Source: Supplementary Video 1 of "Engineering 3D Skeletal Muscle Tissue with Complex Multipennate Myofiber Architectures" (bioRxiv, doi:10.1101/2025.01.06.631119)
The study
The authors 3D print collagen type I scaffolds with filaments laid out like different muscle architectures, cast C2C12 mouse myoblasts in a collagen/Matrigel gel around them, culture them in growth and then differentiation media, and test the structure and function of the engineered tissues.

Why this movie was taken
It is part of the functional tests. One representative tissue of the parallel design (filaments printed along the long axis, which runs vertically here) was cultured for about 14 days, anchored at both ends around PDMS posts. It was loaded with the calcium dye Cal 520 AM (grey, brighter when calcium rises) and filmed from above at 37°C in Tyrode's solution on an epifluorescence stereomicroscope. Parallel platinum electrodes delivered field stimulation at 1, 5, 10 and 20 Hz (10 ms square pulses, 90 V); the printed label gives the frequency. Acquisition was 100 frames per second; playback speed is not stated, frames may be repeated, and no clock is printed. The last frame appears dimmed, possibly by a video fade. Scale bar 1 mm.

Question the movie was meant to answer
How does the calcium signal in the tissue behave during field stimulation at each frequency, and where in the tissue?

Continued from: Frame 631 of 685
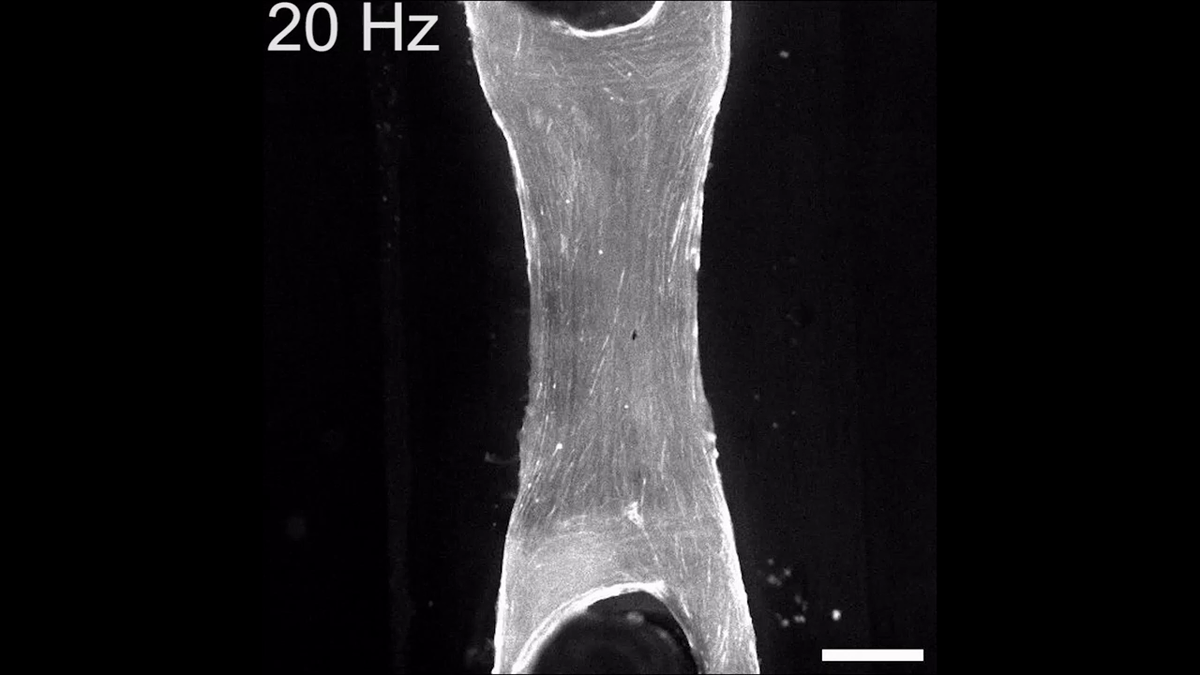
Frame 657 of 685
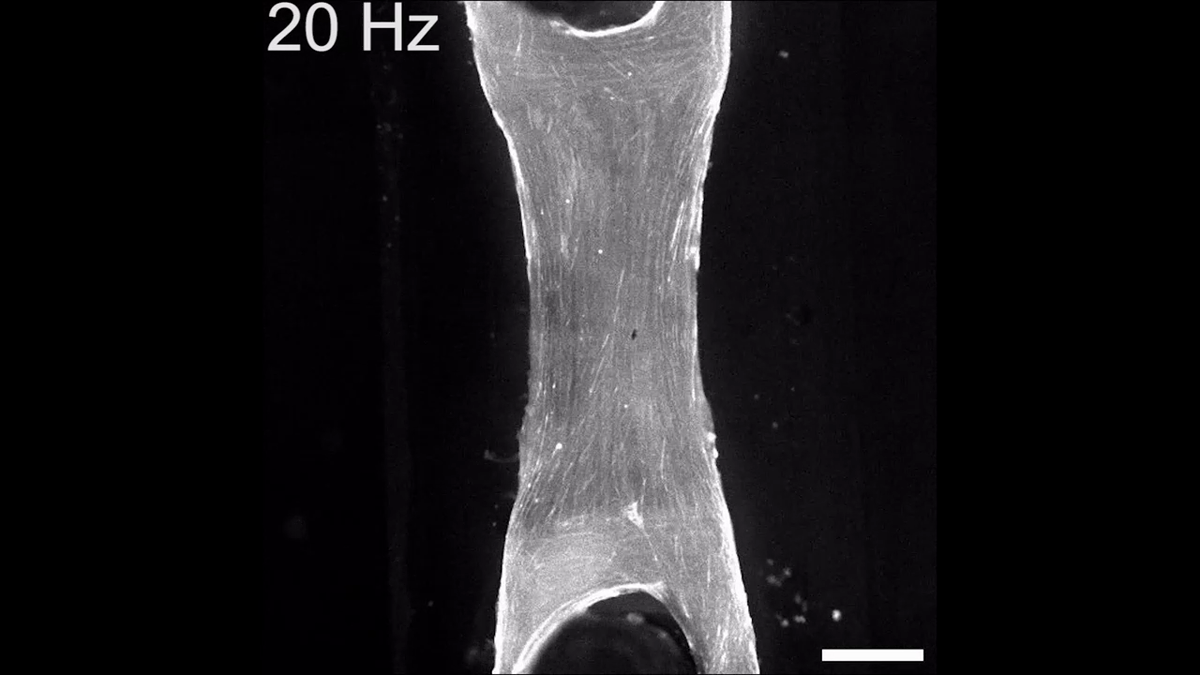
The myotubes hold the 20 Hz plateau: Cal 520 stays high from post to post with almost no further decline, so release and SERCA uptake are now probably close to balance. The strap has been driven for about 100 movie frames, roughly 3.3 s or some 65 pulses on the earlier timing estimate. No moment shows a drop toward rest, and only a small ripple, about a tenth of the rise, remains. The signal is therefore nearly but probably not fully fused, though dye kinetics may smooth larger swings in calcium itself.

After the early loss of about 30%, the slow sag has levelled off, which argues against progressive failure of excitation or continuing loss of releasable calcium. The branched cell near the lower post, which kept its own beat at 1 Hz, stays lit, as do the margin bundles and oblique myotubes, so rapid pacing probably overrides or masks their own rhythms.

The outward shift of the margin landmarks persists, slightly reduced, and shaft landmarks hold position, so no further shortening shows, as expected if the posts keep any contraction nearly isometric.

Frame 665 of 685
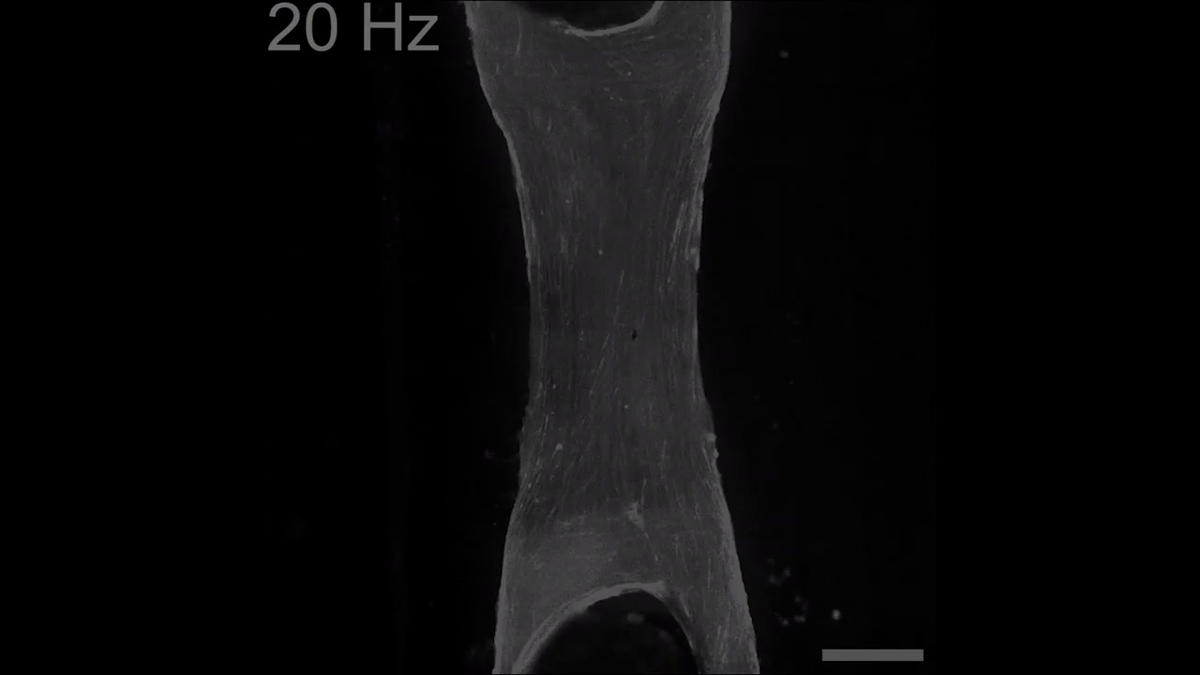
The myotubes still carry raised calcium as the 20 Hz recording fades out, and nothing shows them returning to rest. The label and scale bar dim together with the tissue, so most of the lost Cal 520 signal is the video fade rather than SERCA clearance. Relative to that fade, the margin bundles, oblique mid-shaft myotubes and branched cell with its processes still stand out, unlike the nearly even tissue before the train. A small real decline, or a fall between pulses, could be hidden here, and recovery after the train is not shown.

Across the movie, release and reuptake separate cleanly at 1 Hz, calcium swings pulse by pulse with incomplete recovery at 5 Hz, ripples on a raised level at 10 Hz, and nearly fuses at 20 Hz. Responders extend from post to post and are strongest at the margins. Mechanical change stays at the scale of 10–20 µm at the margins, so the anchored strap hardly shortens; force itself was not measured here.

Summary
Myotubes formed from fused C2C12 cells in a collagen-filament strap between two posts release calcium together when a field pulse depolarises them; SERCA probably then clears it. Taking 30 movie frames per 1 Hz pulse, each frame is roughly 33 ms, provided playback stays constant.

At 1 Hz, Cal 520 rises from post to post near frames 94, 124, 154, 184 and 214. Most of each rise fades within five to seven frames (about 0.2 s), and individual myotubes flare between pulses. In the 5 Hz recording (train from about 252) calcium swings with every pulse, about every 6.3 frames. After two summed transients the shaft falls to about 15–40% of its rise between pulses.

The 10 Hz response starts near frame 410: calcium stays raised, but a ripple deepens from about a tenth to about 40% of the rise while peaks lose about a fifth. The 20 Hz response starts near 556, peaks within seven frames, loses about 30% by 631 and then holds to 657. The fade at 665 hides recovery. Landmarks on the margins shift outward by about 10 µm per 1 Hz pulse and 20 µm at 10 and 20 Hz, probably a nearly isometric contraction, though edge brightening may contribute.

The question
The movie largely answers it. Responders extend from post to post at every frequency, brightest along the margins and including crosswise myotubes near the posts. At 1 Hz, separate transients return near baseline (95–231, clear). At 5 Hz, every pulse gives a separate transient with incomplete recovery (253–379, clear). At 10 Hz, calcium ripples on a raised level and summation weakens during the train (411–521); the apparent low at 485 is a trough, not a sag that later recovers. At 20 Hz it nearly fuses, with a residual ripple of about a tenth of the rise (557–657). Waveforms at 10 and 20 Hz are known only indirectly, because the pulses come about as fast as the movie frames; clipped margins limit amplitude comparison, and recovery after the 20 Hz train is not shown.

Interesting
An upper-shaft bundle flared alone nine to ten frames (0.3 s) after all five 1 Hz pulses. After each of the three pulses from 124 to 184, and in part after the first, it flared again at about the same interval until the next pulse. A branched cell about four millimetres away kept a similar beat. The timing is clear; the cause is not. The bundle stayed quiet for 18–20 frames before the 5 and 10 Hz trains, so after-discharges triggered by the pulse are as likely as an intrinsic 3 Hz rhythm that the pulse resets. Film unpaced tissue and vary pulse timing, then block sodium channels, ryanodine receptors or gap junctions.

Summation weakens during the trains: lows deepen at 5 and 10 Hz, and the 20 Hz level sags. Release declines during trains in mouse fibres (PMC10163276), but faster uptake could also contribute; confidence is moderate. Test caffeine-releasable calcium before and after a train, and slow SERCA.

Margin myotubes signal most strongly. They may be denser, more mature or better supplied with oxygen and dye than the core; the pattern is certain, but the cause is not, since the thick, curved edge could contribute. Use ratiometric calcium imaging, and section the tissue for myosin, nuclei, hypoxia and cell death.

Crosswise myotubes near the posts respond although the filaments run lengthwise. Tension wrapping the anchors may override filament guidance there; their excitability is fairly certain, the mechanism a guess. Change post shape or omit filaments, then map myotube orientation, collagen alignment and strain during compaction.

